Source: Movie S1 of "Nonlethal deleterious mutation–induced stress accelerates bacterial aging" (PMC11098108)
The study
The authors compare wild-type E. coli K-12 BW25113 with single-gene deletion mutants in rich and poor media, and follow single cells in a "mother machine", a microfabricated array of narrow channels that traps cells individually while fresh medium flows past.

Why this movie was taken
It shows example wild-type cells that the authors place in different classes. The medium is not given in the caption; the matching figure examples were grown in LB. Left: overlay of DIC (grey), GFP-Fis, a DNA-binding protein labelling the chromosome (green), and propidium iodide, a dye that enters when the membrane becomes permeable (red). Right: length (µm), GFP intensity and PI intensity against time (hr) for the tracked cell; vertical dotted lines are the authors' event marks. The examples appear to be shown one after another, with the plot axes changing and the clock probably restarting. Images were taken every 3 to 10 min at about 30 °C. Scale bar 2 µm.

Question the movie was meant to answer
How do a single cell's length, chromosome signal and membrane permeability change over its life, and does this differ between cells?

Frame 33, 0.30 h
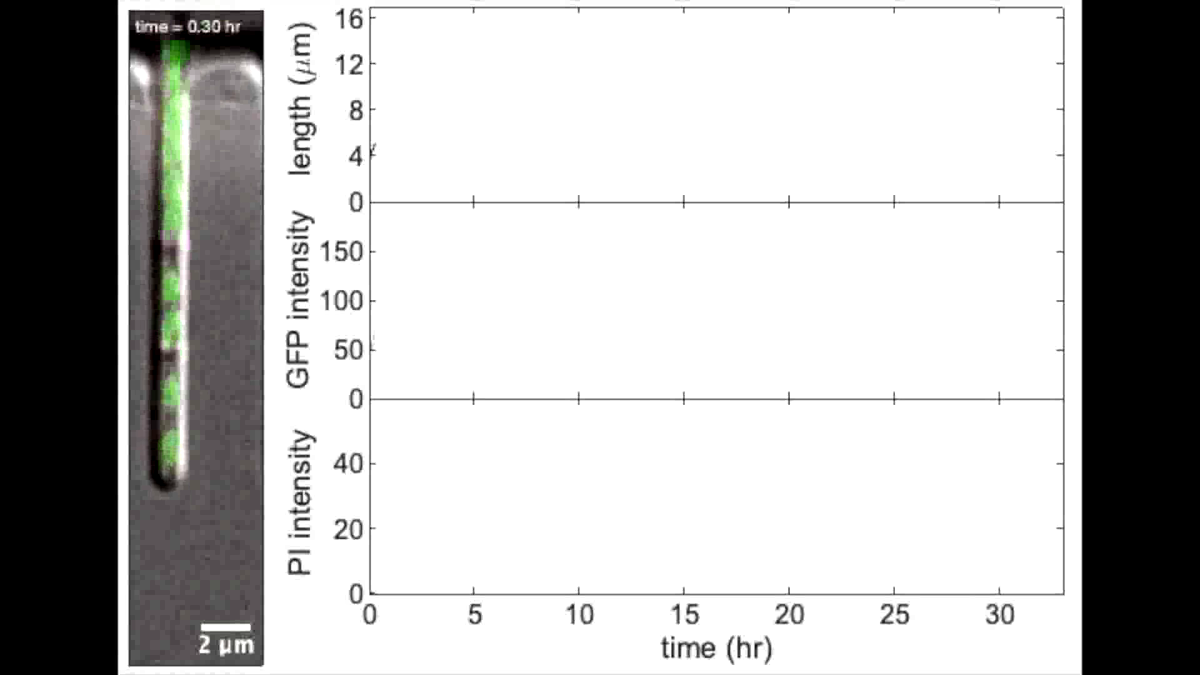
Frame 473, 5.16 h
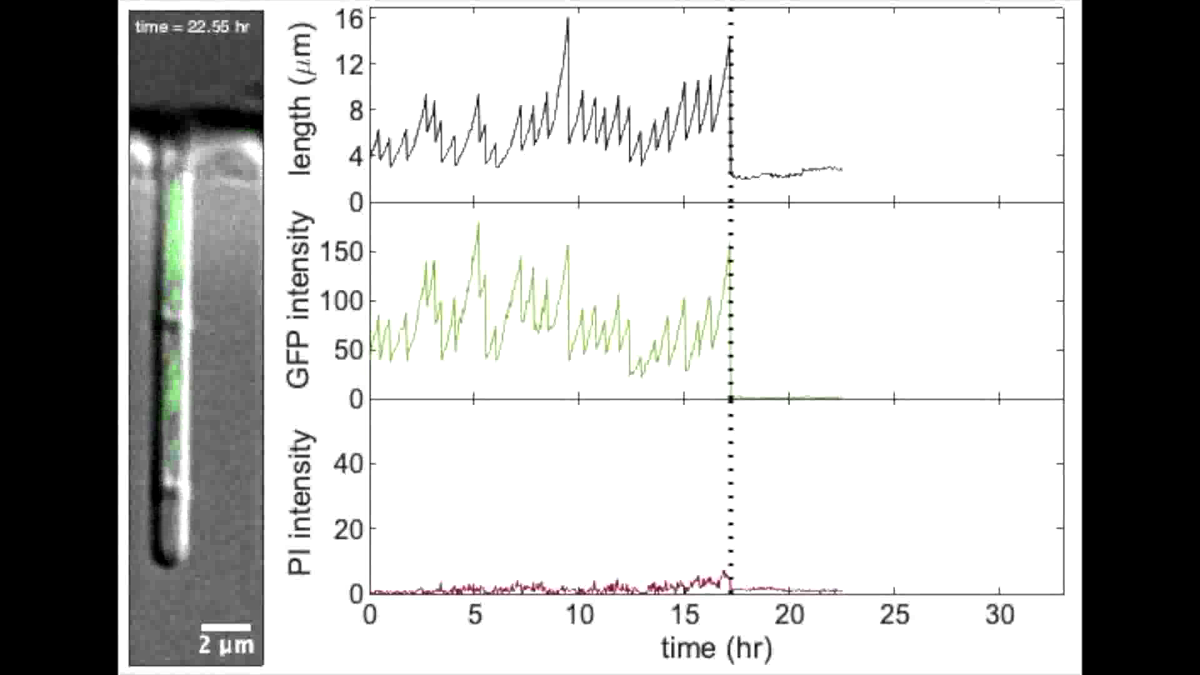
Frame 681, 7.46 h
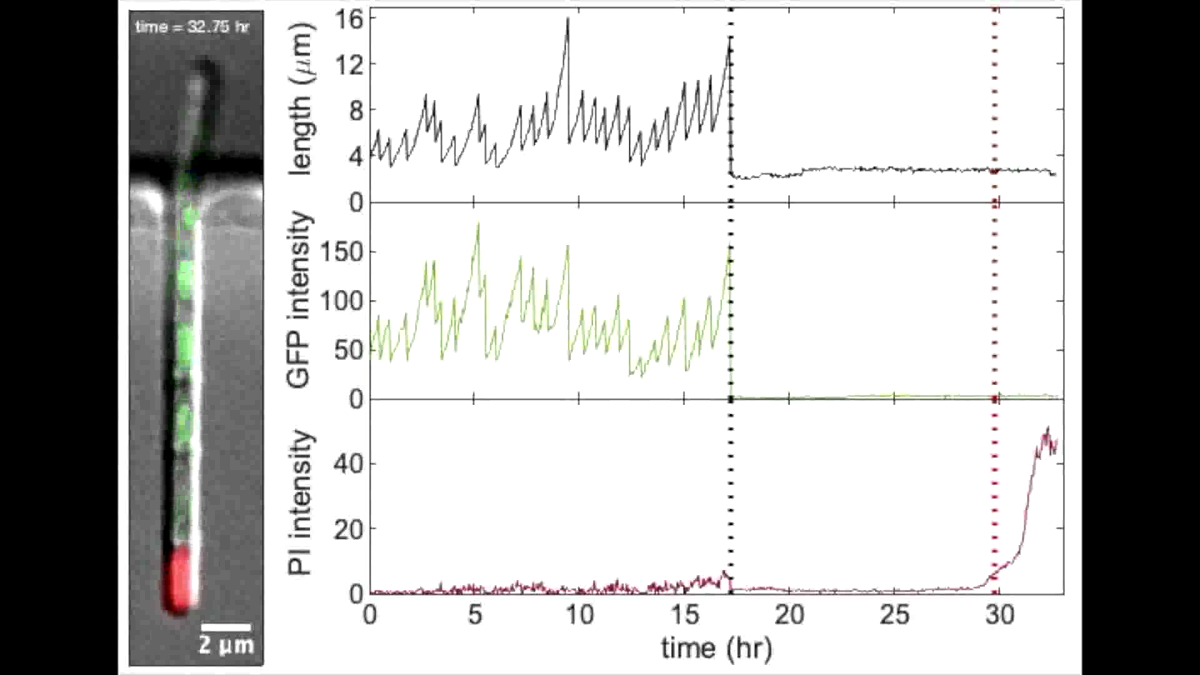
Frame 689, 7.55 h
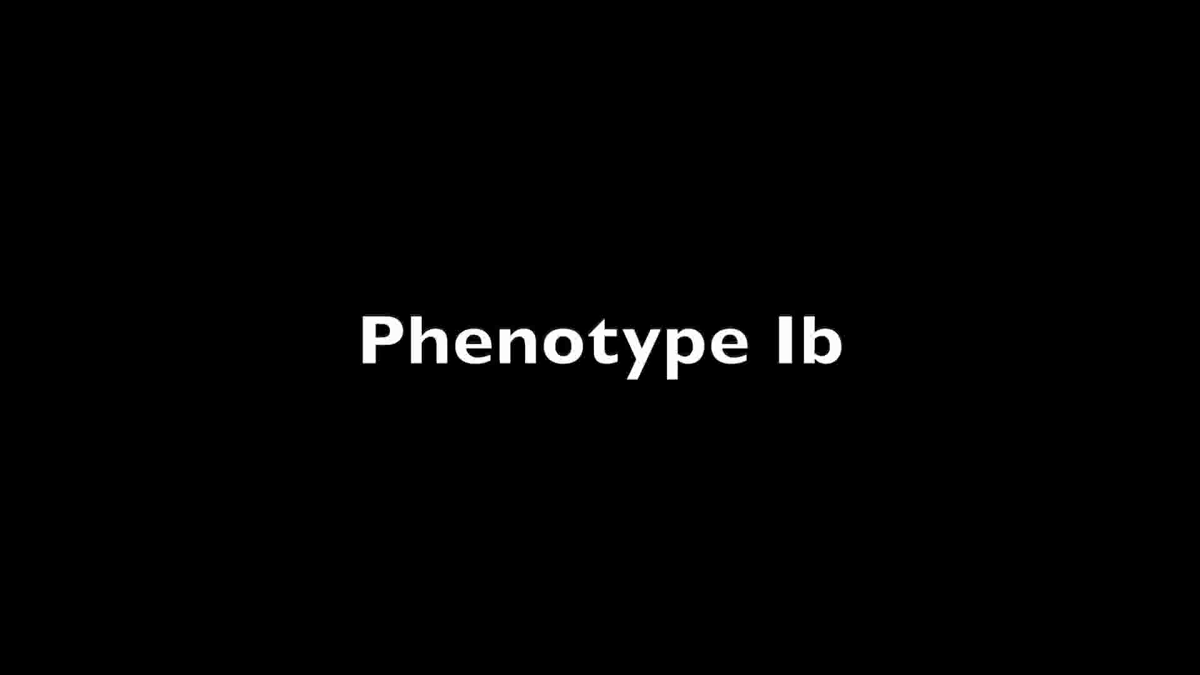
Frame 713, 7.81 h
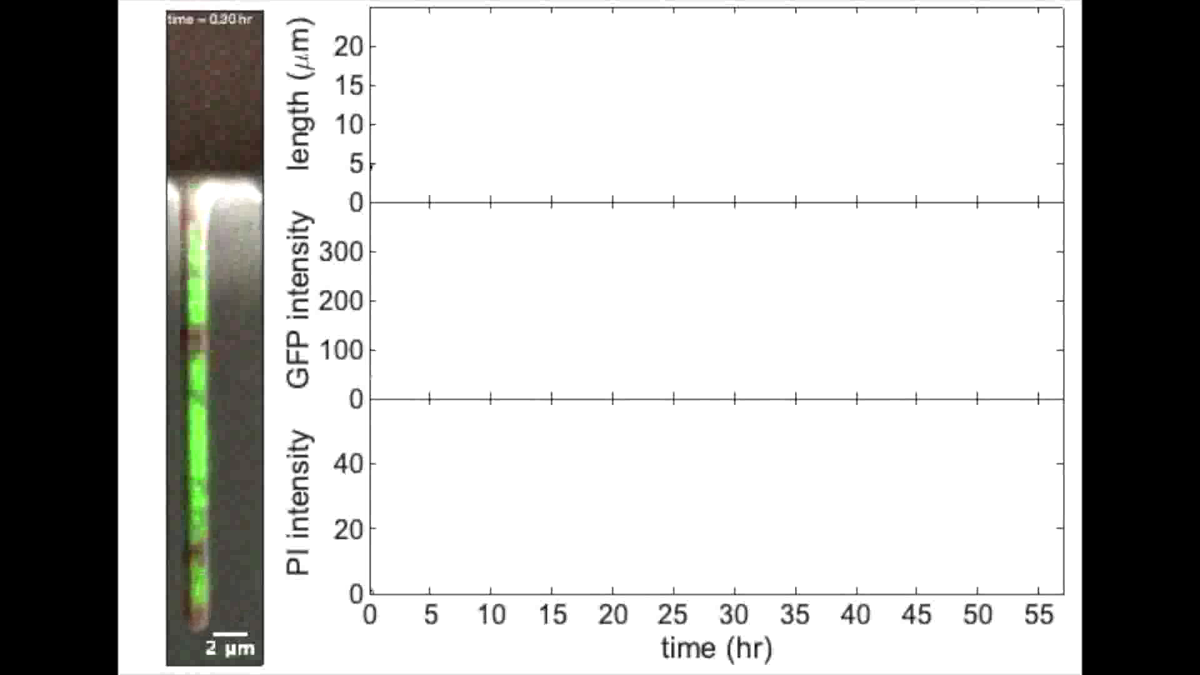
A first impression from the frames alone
Terminal division may discard a Fis-free old pole while the sister lineage stays healthy. From ~15.3 h Fis is often missing from the last 2-3 µm at the old pole, and the ~14 µm filament then divides to leave a ~2 µm Fis-poor remnant. Neighbours on the open side keep Fis-labelled nucleoids and exclude PI throughout. Aggregates are known to collect at old poles and to compete for space with nucleoids. Inference: a growing polar inclusion could push the nucleoid away, so that a septum in the DNA-free zone cuts the pole off. The mother's death would then be disposal of a damaged pole rather than collapse of a whole cell. No aggregate marker is present, so this is untested.

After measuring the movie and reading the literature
Old cell end, without chromosome signal, splits off
In the one cell of this type filmed, a wild-type bacterium grew at its usual speed until it divided very unequally, leaving a short old end with almost no chromosome signal that later died, while the rest went on dividing; whether damage was discarded is untested.

What could not be tested comes first. There is one Ia cell (1 of 1), no aggregate or glycogen marker, no DNA stain, and frames too sparse to time the sister's growth. "Disposal of a damaged pole" is therefore untested.

The event itself is real. The mother's old pole lies at the closed channel end. Its Fis-free distance rose from a median 1.46 to 2.33 µm in the last 2.7 h, in the same direction at three thresholds and beyond every earlier ten-frame window. Two results count against a steady, pole-specific clearing. The gap also tracks cell length (rho 0.57), leaving a partial correlation with time of only 0.27-0.42. The largest internal gaps widened too (half-gap 0.85 to 1.14 µm). Only 6 of 10 late frames exceed the early 90th percentile, and earlier large gaps closed again. "Often missing" is right; "gradual" is weakly supported.

Before the cut the cell elongated at about 0.9-1.1 /h, within its usual 0.7-1.2 /h. The last division kept about 0.15 of its length, against 0.44-0.66 normally and 0.32 after a 16 µm filament it survived. Remnant GFP was 3.4 against about 79. The remnant lengthened from about 2.2 to 2.8-3.0 µm and took up PI only after about 29 h. The sister began as a filament with diffuse Fis, then divided repeatedly without PI. "Healthy" fits later, not at once. Late PI shows nucleic acid remains, perhaps RNA, so I say "Fis-free", not "DNA-free".

The likeliest reading is a misplaced nucleoid in a filament that divided near its old pole (48%); material at the pole pushing the nucleoid away is a close second (40%). DIC shows no convincing inclusion. Plasmid loss would fade gradually.

The source paper shows this cell in Fig. 6A and reports chromosome loss at the last division; Ia is 7.3% of wild-type LB cells in the scored experiment. Its Fig. 4 averages show slowing and longer birth length in the last generations, so this cell is not typical of all deaths. Figs 5, 7 and S8 do not address polar clearing.

The nearest precedent is PMC4836754: in csrA mutants, glycogen fills the old pole, the chromosome is excluded and a small DNA-free old-pole cell is left while daughters are young. ΔminC minicells eject aggregates. What remains new is a single wild-type example that grew normally to the end. All Ia cells, with glycogen and aggregate markers and a glycogen-deficient strain, would decide.

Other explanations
1. Filament division with nucleoid misplacement, no inclusion: see above, about 48%. For: gap scales with length; last filament was long; Fis diffuse in the sister. Against: extra polar gap at all three thresholds; the 16 µm filament at 9.33 h kept about 5 µm and survived.
2. Old-pole material excluding the nucleoid: about 40%, untested.
3. GFP-Fis plasmid loss: fades gradually over divisions in the SI description and Movie S2; here signal drops at one septation and the sister keeps it. About 5%. Residual DNA in the remnant is not excluded, because late PI shows nucleic acid, possibly RNA (inference).
4. Display threshold or Fis dimming: authors' plotted trace also drops; about 4%.
5. Whole-cell collapse of the mother: no clear slowing before the last septum in this cell. But Fig. 4D shows the average elongation rate of wild-type LB cells falling in the last generations, so the typical death differs from this cell or counts the post-division remnant. About 3%.

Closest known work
Nearest: PMC4836754 (opened). csrA mutants gather glycogen at the old pole, lose Hns-GFP at the last division, leave a smaller old-pole cell without stained DNA that stops dividing; new-pole daughters are born young; the authors mention purging as a possibility. Same sequence. Left as new here: one wild-type cell, in presumably LB, with normal growth to the end, and a remnant that lengthens about 30%; the cause is unknown.
PMC6147132 (opened): ΔminC minicells come mainly from old poles, carry IbpA aggregates, and benefit producers under streptomycin. Same disposal idea, with marker; mutant.
PMC12706056 (opened): old-pole glycogen offsets nucleoids and divisions in wild type leaving exponential phase. Same geometry; different growth phase.
PMC12802146 (opened): DnaK-marked aggregates at maternal old poles; relative size predicts slowing; mothers enlarge. No chromosome loss in the passages read.
PMC3636022 (abstract opening only): nucleoid crowding localises aggregates.

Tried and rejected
Ib and II mothers as controls: usable bins gave mostly 0.65-1.2 µm (Ib, but 1.71 and 2.79 in two bins) and 1.2-1.8 µm (II, second half). Pole detection failed in the first half of II, and a very bright Fis body biases the last Ib bin. No clean contrast is claimed, and the II values overlap the Ia early values. The Mann-Whitney P=0.0004 of a check treats serial frames as independent and is superseded by the circular-shift test of a check. Remnant gap after frame 373 not used (it includes the sister). Kymograph of a check clipped late frames; replaced in a check. Spurious divisions at axis ticks and the dotted line in a check removed in a check. No convincing polar inclusion in DIC. Sister doubling time not measurable at this sampling.

